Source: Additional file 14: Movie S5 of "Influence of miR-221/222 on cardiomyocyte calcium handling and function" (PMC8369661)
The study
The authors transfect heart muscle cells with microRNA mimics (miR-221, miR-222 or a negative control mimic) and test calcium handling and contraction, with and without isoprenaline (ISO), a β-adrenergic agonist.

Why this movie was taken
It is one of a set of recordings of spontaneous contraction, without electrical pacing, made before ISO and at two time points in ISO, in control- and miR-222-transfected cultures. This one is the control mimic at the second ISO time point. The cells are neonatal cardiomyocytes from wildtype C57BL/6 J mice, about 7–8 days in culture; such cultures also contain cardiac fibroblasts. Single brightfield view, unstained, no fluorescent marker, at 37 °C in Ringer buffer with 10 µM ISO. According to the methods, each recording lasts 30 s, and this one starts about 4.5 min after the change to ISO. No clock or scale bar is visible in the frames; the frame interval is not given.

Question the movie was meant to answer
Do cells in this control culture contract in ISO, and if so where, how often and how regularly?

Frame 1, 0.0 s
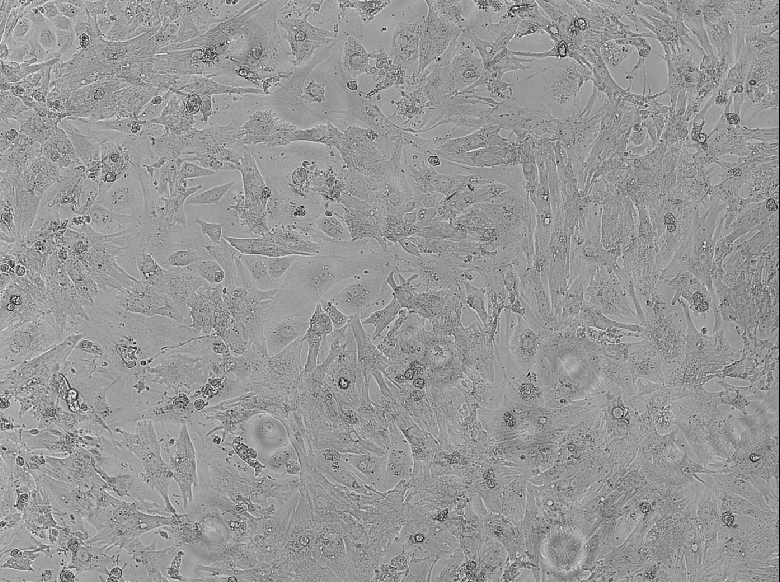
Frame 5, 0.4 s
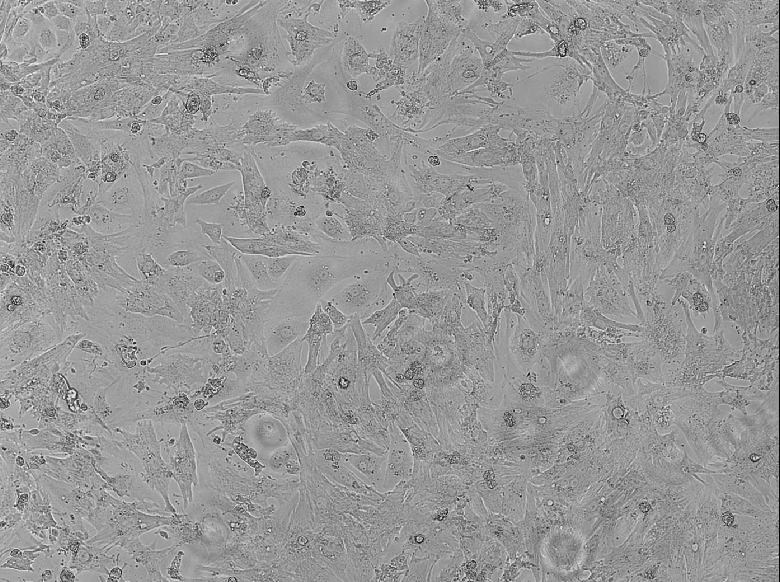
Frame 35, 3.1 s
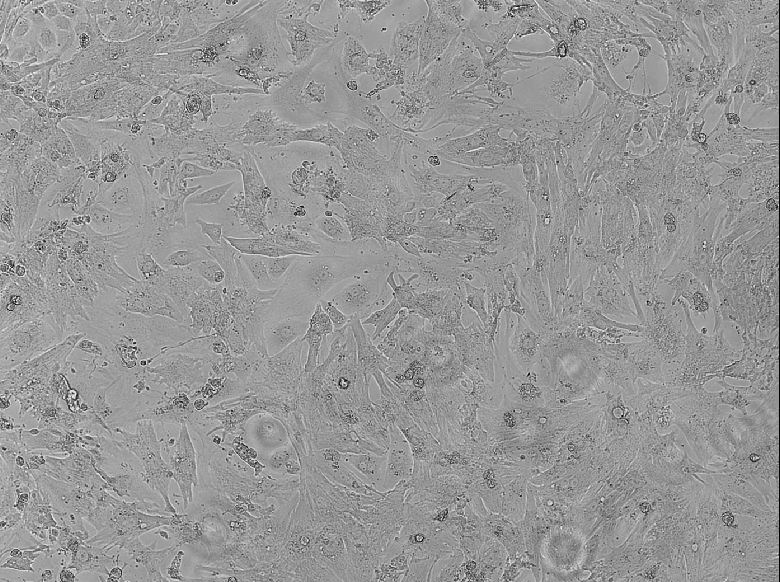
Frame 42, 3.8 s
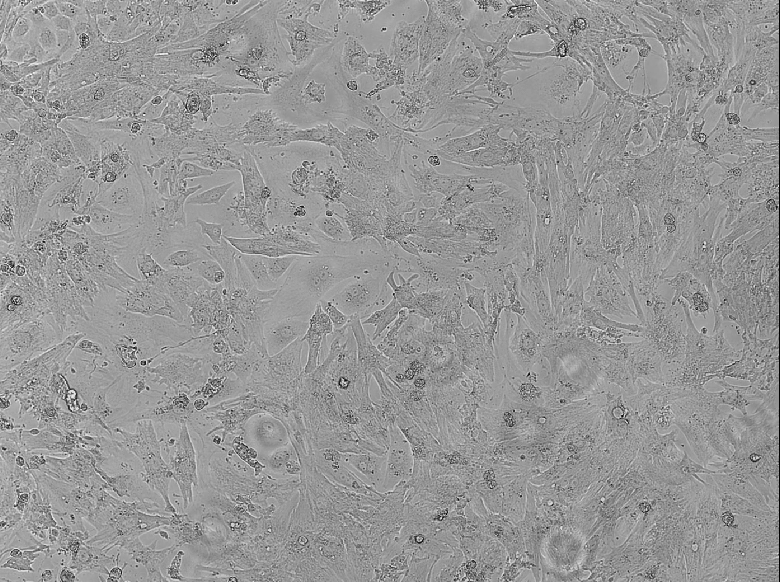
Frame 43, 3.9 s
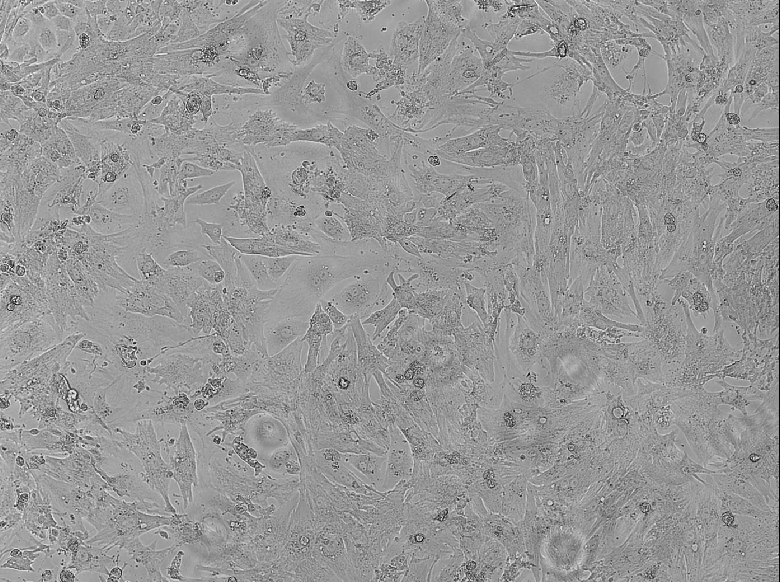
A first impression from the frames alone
Beating rate swings about twofold within 30 s in constant isoprenaline. Frames: the whole layer beats near 4 per second at the start, slows to about 2.2 per second by about 8 s, stays slow and uneven to about 18 s, then climbs to about 4.7 per second at the end. The granular areas stay coupled throughout. The gaps lengthen and shorten through intermediate values. Established: beta-adrenergic drive raises pacing through cAMP, HCN current and sarcoplasmic calcium cycling, and spontaneous rate can wander in neonatal rat cultures. Inference: a slow process is modulating automaticity, such as sodium or calcium load, sarcoplasmic reticulum filling or cAMP level, or the leading site is moving. The background gives no reason for a swing. Any 30 s rate average used to compare mimics would depend on where in the swing the recording starts.

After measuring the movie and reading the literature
Heart-cell layer beats fast, slow, then fast again
One sheet of cultured mouse heart cells kept in a constant dose of an adrenaline-like drug slowed to about half its beating rate and sped up again within 30 seconds, in both of the two recordings made of it in the drug.

What causes the swing cannot be tested with these movies: there is no voltage or calcium signal, no continuous record and only one dish that swings. What can be said is that the swing is real.

In this movie the layer beats at 4.1 Hz in the first 5 s, 2.3-2.4 Hz between 10 and 20 s, and 4.6 Hz at the end. All 20 regions follow (r = 0.93-0.99). Shuffling the intervals does not reproduce it (p = 0.0002).

The camera is slow: a contraction fills about one frame. Contracted frames are never repeated, contraction area per beat is steady, and the count is the same at thresholds 0.10-0.20. The best control is in the earlier recording of the same dish, ISO1, which swings similarly (2 s profile r = 0.93). There a cluster at the left edge is uncorrelated with the layer for the first 49 frames (r = 0.04), beats every 4-5 frames mostly while the layer beats about every 3, and hardly changes when the layer slows; this holds at thresholds 0.10-0.40. Distorted frame timing could not do that. The cluster later follows the layer, so it does not check the final acceleration.

The swing was found in 1 of 5 other movies opened, from the same dish. It was not detected in this dish before isoprenaline or in two isoprenaline recordings of a miR-222 dish. In an untransfected culture 8 of 9 tiles were flat and one gave p = 0.013, uncorrected. Absence in miR-222 is one dish, so no effect of the mimic follows.

The first reader's mechanisms remain inference. Beat order did not change detectably between phases (4 of 4 comparisons p > 0.3), a weak test at this speed. Similar timing from frame 1 in both recordings could mean a disturbance when recording starts, a cycle, or chance: 6 of 30 circular shifts still give r of 0.82 or more. Each recording holds one swing, so periodicity is not shown.

The paper plots the falling limb in Fig. 5A and reports beats per 30 s. Counts are 84 and 98 against 49 in control, so the drug effect stands in this dish, and the slow phase still exceeds control; 10 s windows would mislead.

Wandering rate, bursts and pauses are known in murine and rat cultures (PMC9541716, PMC4452796), although isoprenaline steadied or did not change rhythm in the second. What is left as new is the paired shape, in one dish. Several minutes at 50 fps or more, with the lamp left on and several dishes, would decide.

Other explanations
1. Disturbance at the start of each recording acting only under isoprenaline (about 22%). For: same course in 2 of 2, r = 0.93; among 30 circular shifts none beats zero shift, though 6 of 30 reach 0.82 or more, so a chance match of phase is roughly 3-20%. A stretch-induced acceleration that fades within seconds is described in PMC9541716, but would not explain the late acceleration. Against: not detected in mc control or 2 miR-222 isoprenaline movies (profile r with this movie 0.25, 0.13, 0.08); grey level flat.
2. Uneven, dropped or repeated frames (4%). For: frame counts vary, 315-335. Against: area per beat, no repeated contracted frames, cluster in ISO1.
3. Aliasing or missed beats (3%). For: one-frame contractions; 16% misses if pulses are only 1.0 frame wide. Against: misses equal at both rates, flat rest of 3-4 frames, no passage through a 2-frame period before slowing.
4. Chamber temperature cycling (3%). Against: needs several degrees within 10 s (established Q10); other dish flat. Temperature not measured.
5. 2:1 block (3%). Against: graded intermediate intervals.
A moving leading site is a sub-case of the intrinsic explanation, not detected within view and untested outside it.

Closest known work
Nearest: PMC9541716 (opened by passages): murine cardiomyocyte cultures whose intervals fluctuate widely, with sequences of short intervals, long pauses, self-similar variability and changing origin. Same: slow correlated rate wandering without pacing. Differs: no isoprenaline experiment (authors say so), and no two matched swings in passages read.
PMC4452796 (opened by passages): neonatal rat monolayers with interval variability and pauses between bursts. Isoprenaline (100 nM) left variability unchanged on glass and reduced it on PDMS 1:20, which goes against a general destabilising effect of the drug.
PMC8178324 (opened by passages): joined clusters change rate on synchronising; no slow swing.
PMC11190318 (opened by passages): isoprenaline raises rate in hiPSC cardiomyocytes; no twofold swing in passages read.
PMC11666346 and PMC8198068 (abstract openings only): isoproterenol alternans; sodium and pacemaking model.
Left as new: only the paired, similarly shaped swing in one dish at 10 µM isoprenaline.

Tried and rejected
Repeated frames; missed weak beats (threshold sweep, simulation); drift, focus and lamp change. Debris jitter as a clock: uninformative. Leading-site shift within view: not detected, 4 of 4 comparisons p > 0.3. Chance ordering of intervals: rejected in 2 of 2 mc ISO movies, not in mc control or miR-222 movies. Claim that the cluster is a clock for the whole swing: narrowed to the slowing in ISO1. Claim that the untransfected culture is wholly flat: narrowed to 8 of 9 tiles. Periodicity: one swing per recording cannot show it.

